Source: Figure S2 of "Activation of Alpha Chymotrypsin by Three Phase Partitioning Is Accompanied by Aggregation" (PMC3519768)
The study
The authors take pure alpha chymotrypsin, a protease, through three phase partitioning (TPP: precipitation between a water layer and a t-butanol layer with ammonium sulphate). They compare the enzyme before and after for activity, structure and particle size.

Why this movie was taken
It is the untreated (native) enzyme, the comparison for similar videos of TPP-treated samples. There are no cells. It is a single-panel nanoparticle tracking analysis (NTA) recording on a NanoSight LM10 at 25°C; the size measurements were made in distilled water. There is no fluorescent marker: brightness is scattered light. The particles are too small to be imaged directly and are tracked as scattering centres, so the size of a spot is not the particle's size; the mean amplitude of its motion reflects its size. The lower detection limit is about 25–35 nm. The methods give 10 s per measurement, but the time base of this file is not stated. No scale bar or clock.

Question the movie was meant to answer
What scattering particles are detectable in the untreated enzyme solution, how do they move, and how uniform are they?

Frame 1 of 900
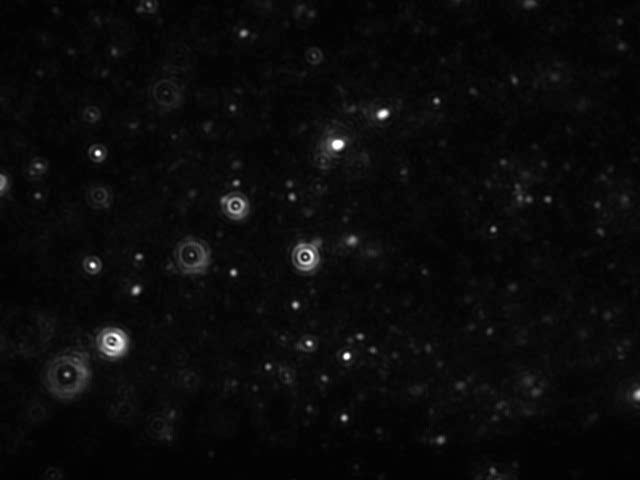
Alpha-chymotrypsin is a compact digestive serine protease of about 25 kDa, roughly 4-5 nm across. It cuts proteins after large hydrophobic residues, using a Ser-His-Asp catalytic triad. A single folded molecule lies far below the 25-35 nm detection limit, so the monomers and small oligomers that probably make up most of the dissolved enzyme are invisible here. What scatters enough light to be seen must be much larger: probably assemblies of many enzyme molecules, though undissolved material, dust or bubbles cannot be excluded. Chymotrypsin is known to self-associate, depending on pH, salt and concentration, and also to digest itself.

Water molecules should jostle each particle, small ones wandering farther than large ones in the same time. This recording uses that Brownian motion to size the untreated enzyme's particles, as the baseline for asking whether TPP changes its association.

The untreated preparation already holds many separate scatterers and looks uneven, with a few intense particles among many faint ones. Because scattering rises steeply with size, that spread suggests a polydisperse population, but depth and illumination also alter brightness; the ringed patterns mark particles out of focus, not large or hollow ones. One frame cannot show mobility, so sizes remain open.

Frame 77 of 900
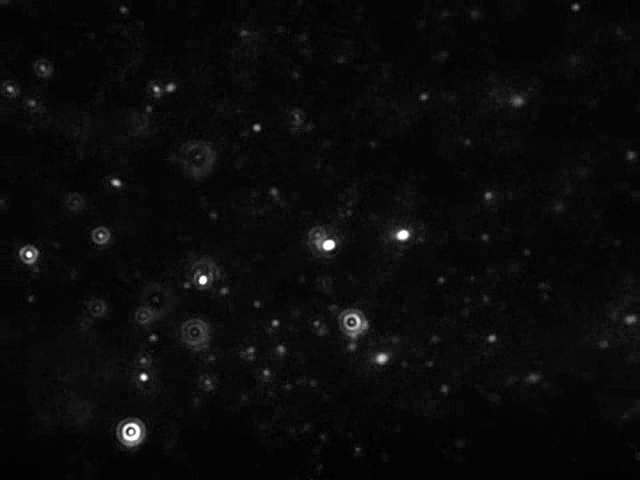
The particles are being carried together through the water while each also wanders on its own. Well-separated bright scatterers and several dimmer ones travel a similar distance in the same direction, which points to bulk drift of the liquid, perhaps thermal convection or residual flow, rather than size-dependent settling. On top of this, the brightest ringed particle zigzags sideways and its neighbours step differently, as expected for Brownian motion. Only that individual component reports size, so the shared drift must be subtracted.

Particles also move through the depth of the illuminated layer. One compact scatterer brightens and then dims again, a broad ringed one fades away, and another becomes intense where only a diffuse halo had been. This strengthens the earlier caution: brightness alone is a poor guide to assembly size. I see no clear joining or splitting; close pairs may simply overlap at different depths. Many faint particles cannot be followed reliably, so faster diffusion is plausible but unproven.

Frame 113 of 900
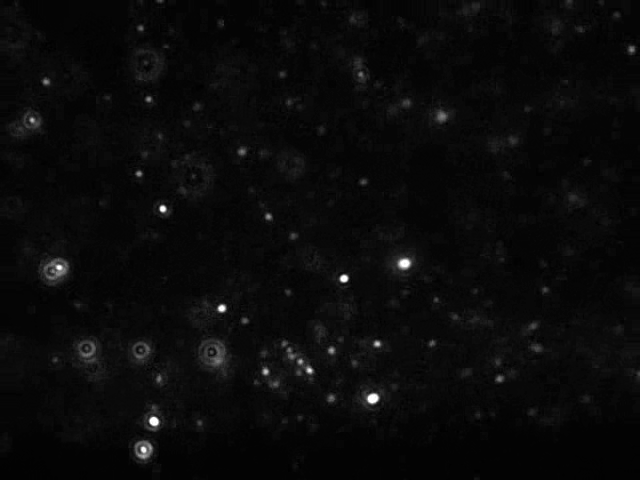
The native enzyme's scatterers keep drifting together while thermal collisions rearrange them. Most of the bright ones shift the same way, yet by unequal amounts, and one dimmer particle travels sideways against its neighbours until it lies over an intense ringed scatterer. That pair still shows two separate centres with different focus, so it is probably a crossing at different depths. Binding would need the two to go on moving as one.

Near the middle, a loose group of faint scatterers becomes sharper, and their spacing changes from moment to moment while brighter neighbours largely keep their arrangement. They are therefore not a rigid cluster, and the contrast modestly supports faster diffusion of smaller assemblies, although particles entering and leaving focus could mimic it. One strong ringed particle fades out and another contracts to a sharper core, fitting movement through depth rather than dissolution or compaction. The population looks dispersed and heterogeneous, with no demonstrated aggregation.

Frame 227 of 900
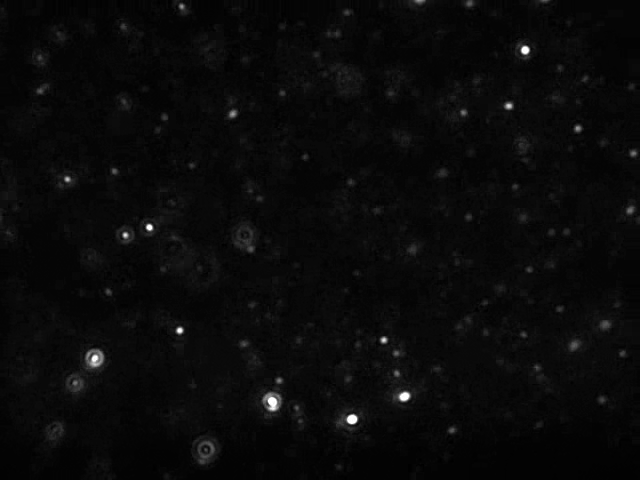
The liquid keeps carrying the native enzyme's scatterers the same way, replacing the sampled population while thermal motion reshuffles it. Two intense particles travel nearly equal distances, but the gap between them changes from moment to moment. A third leaves the field, and intense ones appear on the upstream side.

The suspected crossing pair now probably resolves: two scatterers separate, and their spacing and orientation keep changing, so there is no sign of a stable bond. The loose faint group also scatters and becomes unrecognisable while several bright neighbours remain traceable. This favours weakly scattering, mobile, independent particles over a bound cluster, though some may have left the focal layer.

Late in the interval an intense particle meets a faint ringed neighbour and a small compact one. The compact one pulls away upstream, while the intense particle develops strong rings of its own and an off-centre, elongated core. That could be overlap with the neighbour, or simply one particle moving out of focus; contact is not needed. The untreated preparation therefore still behaves as a dispersed, uneven suspension, with no demonstrable growth of assemblies.

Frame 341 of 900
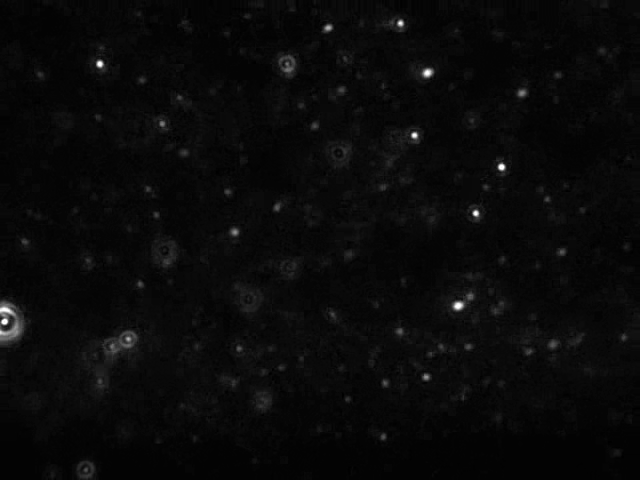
The same slow flow keeps exchanging the native enzyme's particles: the intense group at the downstream end leaves or fades out of focus, while compact scatterers from upstream enter the field, two of them now well inside it. The sampled population has changed but remains uneven, which suggests heterogeneity throughout the suspension rather than a few odd particles.

The off-centre core persists on and off until about frame 270, its tail mostly on the same side within rings that travel with it, then shrinks to a compact spot as the particle dims. One defocused particle explains this at least as well as a bound pair, so contact remains unproven. Close pairs elsewhere change spacing and orientation, as independent diffusers crossing at different depths would. Two ringed particles now nearly touch, too recently to call bound.

An exceptionally strong scatterer arrives at the lateral edge at about frame 277, apparently dims, then brightens and shows its core and rings, probably one particle wandering across the boundary. It advances downstream at a pace broadly like others', arguing against fast settling. It could be a large enzyme assembly, but dust or undissolved material fits equally well. Its sudden arrival is not evidence of growth.

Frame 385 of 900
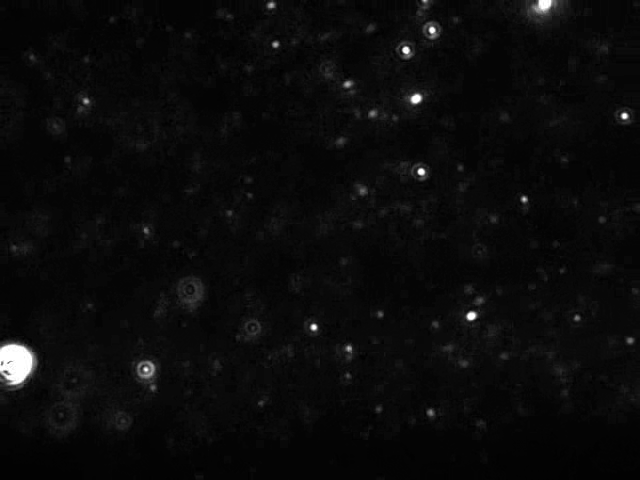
The native enzyme's particles still behave as independent diffusers in a drifting liquid. The nearly touching ringed pair separates clearly, then the dimmer partner, if it is the same particle, swings from beside the brighter one to just downstream of it. Two newcomers at the upstream end also overlap, then separate, so proximity has again not led to demonstrable binding.

The exceptionally strong scatterer advances at roughly its neighbours' pace, but switches repeatedly between a saturated disc and a ringed core. Such reversible changes cannot be growth followed by dissolution. The boundary crossing I suggested earlier may not be the whole explanation: movement in depth, uneven illumination or tumbling of an irregular particle could also contribute.

One compact, intense particle appears to step back against the flow and makes little net progress while most others advance. If it is a single particle, thermal motion is displacing even a bright scatterer appreciably, further weakening brightness as a guide to size. Another intense arrival upstream keeps the population visibly uneven.

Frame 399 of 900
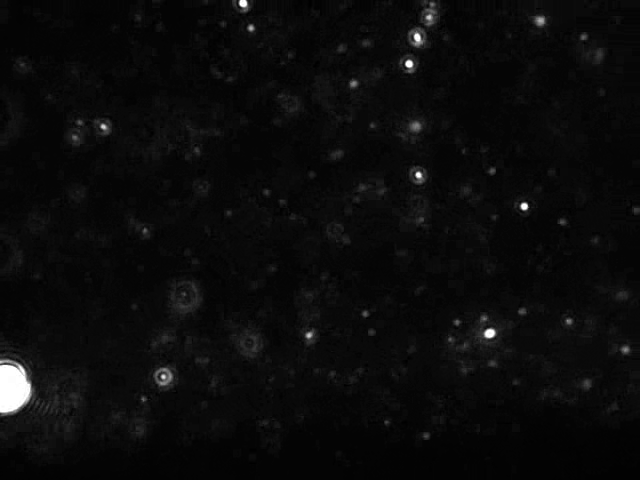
The native enzyme's particles keep diffusing separately as the liquid carries them. The ringed scatterer's dim companion crosses to its other side while the gap between them widens, so they are not moving as a bound unit. A compact bright particle near mid-field steps upstream, then recovers and gains little ground, as thermal motion superimposed on drift could produce.

The exceptionally strong scatterer now moves smoothly downstream, faster than its ringed neighbours, while slipping partly out at the side. This qualifies my earlier statement that it keeps their pace. Its steadiness fits a large particle, but its extra speed could reflect locally faster flow and does not establish settling. Faint rings beside it are lost in its striped glare, so their disappearance does not show capture.

Two bright upstream particles dim as another further downstream intensifies. These opposite changes point to individual movement in depth or orientation, rather than the whole preparation assembling or dissolving. The population remains uneven.

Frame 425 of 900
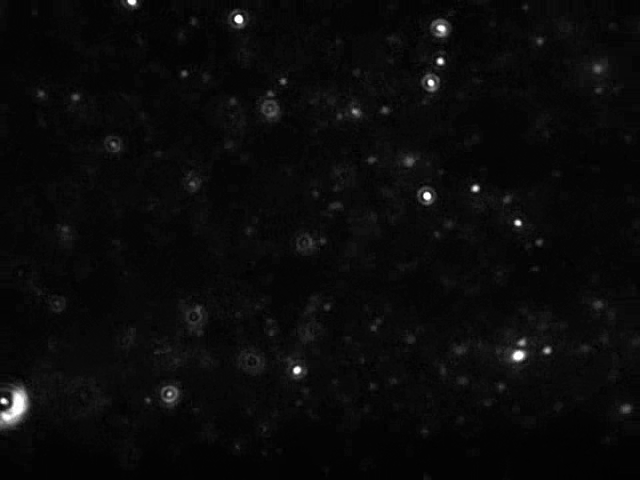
The native enzyme's particles keep meeting and parting in the flow, with no demonstrable binding. A dim mid-field scatterer comes into focus beside a compact bright one, which edges sideways and slightly back against the flow as the two close in. They then more than double their separation as the bright one resumes drifting. The ringed particle's companion also swings around it with changing spacing, so lingering nearby is not attachment. In the upstream chain, two particles overlap, separate side by side, then merge into one intense image at the end; this is too recent to distinguish contact from crossing at different depths.

The exceptionally strong scatterer now advances at about its ringed neighbour's pace, so its earlier extra speed was temporary and gives little support to settling. It still switches between a saturated disc and a ringed core. Near the opposite side, a diffuse particle flares and fades within a few frames, probably through movement in depth or tumbling. Neither reversible change indicates assembly, and the population remains uneven.

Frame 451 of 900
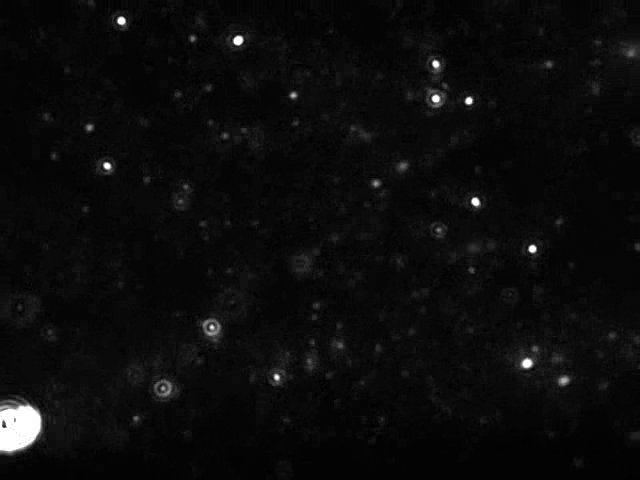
The native enzyme's scatterers go on separating after close encounters, so lasting association is still not seen. The ringed particle beside the exceptionally strong scatterer edges slightly upstream while its dim companion continues downstream, nearly doubling their gap. In the upstream chain, a compact particle swings from upstream of a ringed one to beside it, briefly closing in, then parts. Independent thermal steps on the shared drift would produce both. The merged upstream image becomes a single, weaker scatterer; one partner probably left focus, but binding is not excluded.

Movement through depth is clear: a diffuse ring sharpens into a bright core as it drifts, a bright mid-field particle fades to a faint ring, and two upstream particles flare and dim in turn. Assembly or dissolution would not be expected to reverse so quickly. The strong scatterer keeps alternating between saturated disc and ringed core while advancing about as far as several distant particles, again giving no clear sign of settling. The population remains dispersed and uneven.

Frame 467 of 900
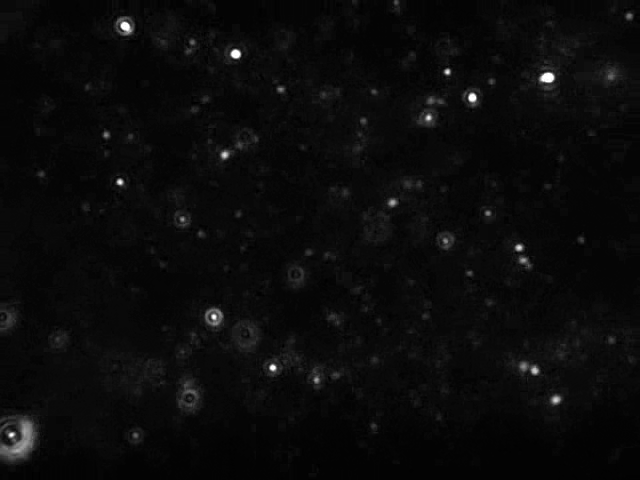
The native enzyme's particles wander far enough in this short interval to partly mask the shared drift. Several upstream scatterers advance, but the ringed one near the exceptionally strong scatterer edges back against the flow while its neighbour slides sideways, defocuses almost to nothing and returns. Random thermal steps explain such mixed directions, which argues against one uniform settling motion.

Close companions remain mobile. At the downstream side, a single intense scatterer resolves into two, and the dimmer one swings from its upstream side to beside it. Near another bright particle, a faint partner appears upstream and later downstream. The first could be a loose assembly separating, but a particle entering focus is more likely; neither pair behaves as a rigid unit.

A faint upstream particle becomes intense within a few frames, and another nearby flares and disappears. The strong scatterer drops from saturation to a ringed core, as before. These changes fit movement in depth or tumbling; no growth or dissolution is demonstrated.

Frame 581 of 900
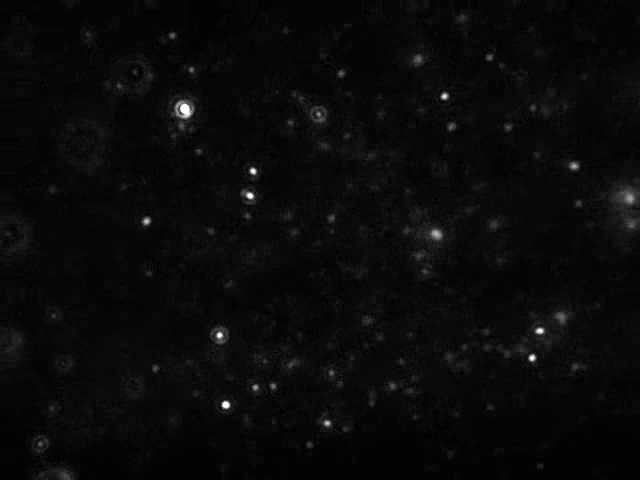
The native enzyme's particles again meet and part instead of associating. Near the upstream side, a bright scatterer has a dim companion beside it; the two almost touch in line with the flow, then draw well apart before one dims. Farther downstream, a faint particle near a loose pair becomes intense, drifts alongside a diffuse neighbour and overtakes it, so they are not one rigid assembly.

Displacements remain unequal. Of the two brightest upstream particles, one advances far more than the other, which stalls midway. Thermal wandering on the drift could produce this, as could different flow at different depths, so the contrast alone does not rank their sizes.

The exceptionally strong scatterer shows a split core and a dim ring, yet flares back to saturation at about frames 511 and 565 as it reaches the downstream edge. A dissolving particle would not recover, so it is probably crossing the edge of the illuminated layer or turning. It advances less than many neighbours, again giving no sign of fast settling. On the opposite side, a hazy scatterer flares and travels downstream; its halo reflects defocus or glare, and its composition is unknown. The population stays dispersed and uneven.

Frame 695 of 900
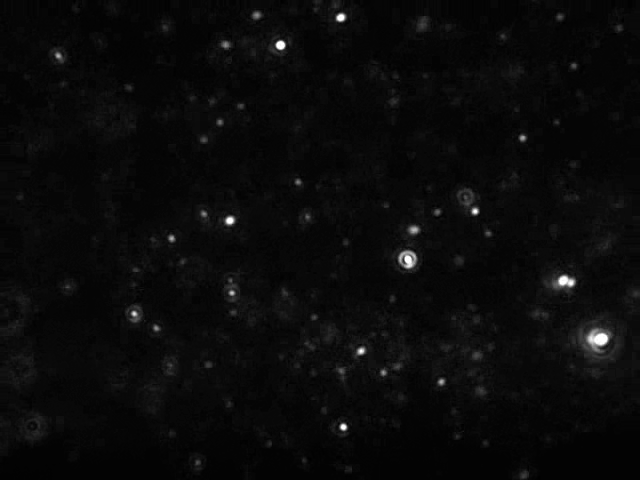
The native enzyme's suspension shows a second very strong scatterer as the first leaves downstream. It flares near the opposite side from about frame 671, with glare and rings, but saturates only about a tenth of the first one's area. It falls from saturating to faint and back within two frames or so, faster than most particles change focus, which favours tumbling or uneven illumination over drifting in depth. Enzyme assembly, dust and undissolved material remain equally possible.

Upstream of it drifts an elongated particle, already intense at about frame 589, which keeps flickering between faint and saturating as it moves. It looks stretched or two-lobed several times and ends with a double core. A recurring elongated shape suggests an irregular assembly, but optical distortion near this edge or overlap with another particle could contribute.

Closeness still does not hold particles together. The upstream bright pair reorients and spreads before one partner fades, and two downstream companions close in, then slowly widen again. A ringed particle and its compact neighbour draw close at mid-field by about frame 687, then part slightly, so they are not a rigid unit.

A bright newcomer from upstream first advances, then slides mostly sideways, as thermal steps on uneven flow would allow.

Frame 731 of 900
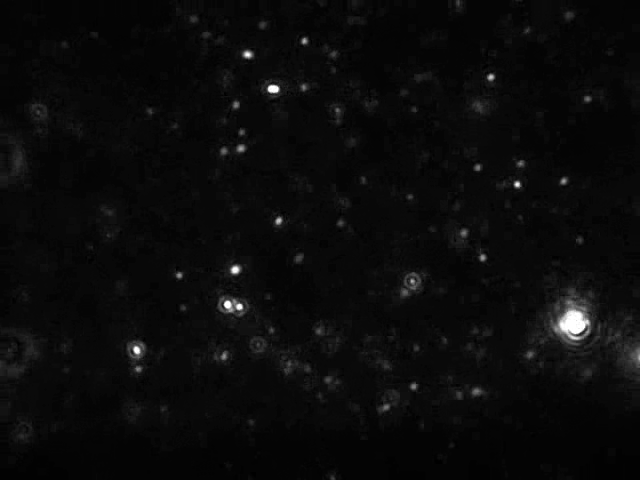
The native enzyme's most persistent candidate for association remains the flickering, elongated particle that had just shown a double core. It repeatedly appears elongated or two-lobed as it drifts, its axis changing, and is most saturated, with broad fringes, midway through the interval and again at the end. An irregular assembly tumbling would look like this, but so would two unbound particles overlapping, and glare can distort the core. Its composition remains unknown.

Meanwhile, the second very strong scatterer collapses to a faint haze within two frames, probably reappears briefly as a weaker spot, and fades again. The intense image at the end is therefore not that particle, and so quick a reversal fits a change in orientation or illumination better than dissolution or slow drift out of focus.

The mid-field approach looks like a crossing: the companion passes from upstream of the ringed particle to just downstream, both ending dim. Farther across, a compact particle gains on a brightening ringed pair whose spacing and orientation change. Most particles still diffuse independently within the drift.

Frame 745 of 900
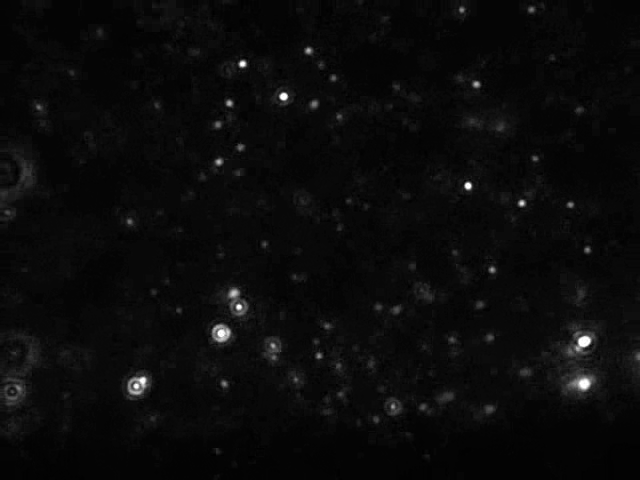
The native enzyme's best candidate for association stays ambiguous. The saturated particle loses much of its glare and shows an elongated, two-lobed core whose shape changes, then ends as a compact ringed spot. A tumbling irregular particle or two overlapping ones would still explain this. A separate scatterer just downstream flickers into view, vanishes, then returns and strengthens. It is probably the second very strong scatterer that had faded, which would favour movement in depth or orientation over dissolution. It keeps a clear gap, so nothing suggests that it split off the candidate.

Elsewhere thermal motion keeps rearranging neighbours. The touching ringed pair opens to more than twice its spacing while one partner makes almost no downstream progress, so they were not rigidly bound. The compact particle behind them dims, recovers and nearly reaches that stalled partner. Farther downstream, a bright scatterer overtakes its small companion, which swings from its downstream to its upstream side and ends touching its rings. Both new contacts are too recent to call binding.

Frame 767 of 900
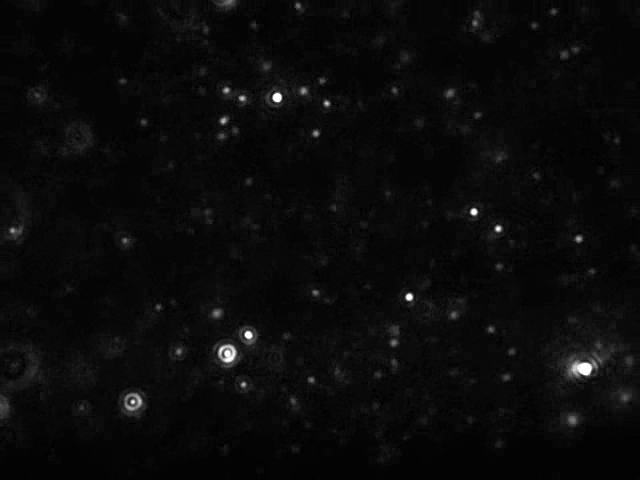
The native enzyme's particles still meet and part under thermal motion within the drift. The compact particle that had nearly reached the stalled ringed partner ends much farther from it. The small companion touching the downstream ringed scatterer passes from its upstream to its downstream side, then can no longer be resolved; it may have left focus, but attachment is not excluded. Two bright particles farther across also close in, then separate slightly.

Upstream, dim particles gather around an intense one because they drift on while it makes almost no net progress. They keep clear gaps, so this is crowding by unequal motion, not demonstrated aggregation.

The candidate assembly shrinks from an elongated, saturated image to a weak spot, then abruptly saturates again. The neighbour downstream vanishes and probably returns, still apart. Such reversals favour changes in orientation or depth over dissolution and regrowth, while a tumbling irregular particle and overlapping ones remain indistinguishable.

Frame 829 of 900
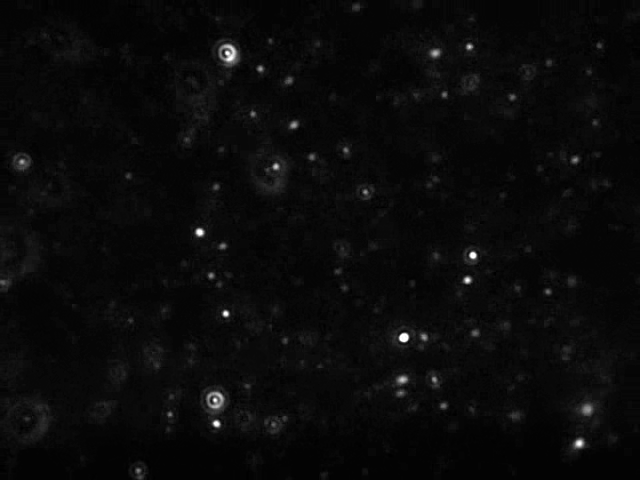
The native enzyme's particles still pass one another without lasting attachment. A compact bright scatterer drifts about twice as far as its ringed neighbour, crosses its image from upstream and ends just downstream with a clear gap, as expected for a crossing at different depths. The small companion lost in the other ringed scatterer's rings probably re-emerges downstream by frame 771, wanders off and comes back beside it, so it was not bound. The intense upstream particle that had stalled now advances and its dim crowd disperses, supporting chance crowding. It then dims beside a broad, faint ring, probably a second, out-of-focus particle; their changing offset argues against a rigid unit.

The candidate assembly again turns elongated, briefly splits into a compact core and a separate fainter spot, collapses to a haze, returns intense, then weakens. The momentary split favours a second particle overlapping it, though tumbling may still contribute. It advances fairly steadily, about as far as another ringed particle, so it gives no clear evidence of settling. A hazy follower stays behind it.

An upstream newcomer strengthens from a faint ring to a strongly scattering core, more likely by moving through depth than by growing. The population stays uneven.

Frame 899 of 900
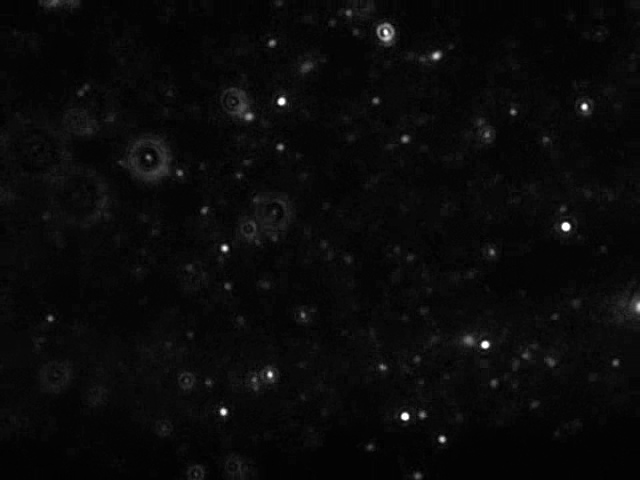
The native enzyme's particles end the recording as they began: dispersed, uneven and diffusing separately within a shared drift. The compact particle taken earlier as simply crossing its ringed neighbour did not just pass. It probably swings back from downstream to upstream, then to the other side, before their gap widens, so it lingered without a rigid bond. The intense particle beside the broad faint ring also keeps changing its offset.

The candidate assembly, again elongated and intense, leaves downstream by about frame 865, unresolved. Its hazy follower closes in and is lost, so contact cannot be judged. Two mid-field partners spread, approach again and seem to exchange brightness. The strong upstream newcomer fades to a faint ring after about frame 871, while a later arrival fades and becomes intense again; depth or orientation explains this better than dissolution or growth. Another very strong scatterer appears at the lateral edge.

Across the movie, the brightest tracked particles take slightly smaller random steps than the faintest, by about 12%, so they are probably larger on average, but by well under threefold. The baseline is therefore uneven in scattering yet less so in mobility, without demonstrated aggregation. Monomers remain invisible, and the particles' composition is unproven.

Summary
Alpha-chymotrypsin monomers, about 25 kDa, are too small to detect here. The movie follows larger scatterers, possibly enzyme assemblies, though dust, bubbles or undissolved material remain possible. Water molecules drive their Brownian motion, which reports size once shared drift is subtracted. Times are frame numbers because the time base is unknown.

At frame 1, the suspension already holds a few intense particles among many faint ones. By frame 77, the liquid carries them together while each wanders separately; this flow slows by about a quarter in mid-movie (frames 300-600) and then recovers. Between frames 113 and 467, close pairs repeatedly meet, change spacing and part, while particles brighten or fade, probably by moving through depth or tumbling. A very strong scatterer enters at about frame 277, flares repeatedly and is leaving at the downstream edge by 591; a second, much less extreme, flickers from about 671. One elongated, two-lobed candidate assembly (frames 589 to about 865) leaves unresolved. At frame 899 the population has been exchanged but remains dispersed and uneven, with no demonstrated aggregation or dissolution.

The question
The movie answers partly. It clearly shows many separate scatterers in the untreated preparation, with intensities from barely visible to saturating (frames 1, 341, 451, 731 and 899). They move by random steps on a shared drift, shown best by unequal displacements and backward steps in frames 77-467. Faint and bright particles drift at similar rates, which fits bulk flow and not settling by size.

Brightness looks non-uniform throughout, but mobility is more uniform. The brightest tracked particles take random steps only about 12% smaller than the faintest, whereas a threefold size range would give roughly twice that difference in the same measurement. Brighter particles are thus probably larger on average, by well under threefold, because scattering rises so steeply with size. Particles too faint or too fast to follow are left out, and absolute sizes need a time base and scale. The movie cannot show monomers, identify particle composition, measure enzyme activity or, alone, reveal what TPP changes.

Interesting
1. Close encounters do not visibly produce lasting pairs (frames 341-467 and 745-899), even when partners linger for tens of frames. Electrostatic repulsion in low-salt water could keep the particles apart. Confidence: moderate for the absence of lasting binding, low for the cause, because many encounters may be crossings at different depths. Test: vary salt and pH, measure zeta potential and track in three dimensions.

2. One particle keeps returning to an elongated or two-lobed shape with a changing axis while its brightness flickers (frames 589-865). It could be a tumbling, irregular assembly or overlapping particles: at about frame 793 it briefly splits into two spots. Optical stretching near that edge may add to it. Confidence: low. Test: depolarised scattering and electron microscopy.

3. Very strong scatterers are rare but recur (frames 277-591, 671-721 and, at the edge, 899). They could be large enzyme aggregates, perhaps containing autolysis products, or contaminants. In other NTA work, the scattering intensity of single particles revealed aggregates even when the size distribution did not visibly shift (PMC6600421). Confidence: high that they recur, low on identity. Test: record enzyme-free water, filter or centrifuge the sample, label the protein fluorescently, and compare fresh, aged and inhibitor-treated enzyme.

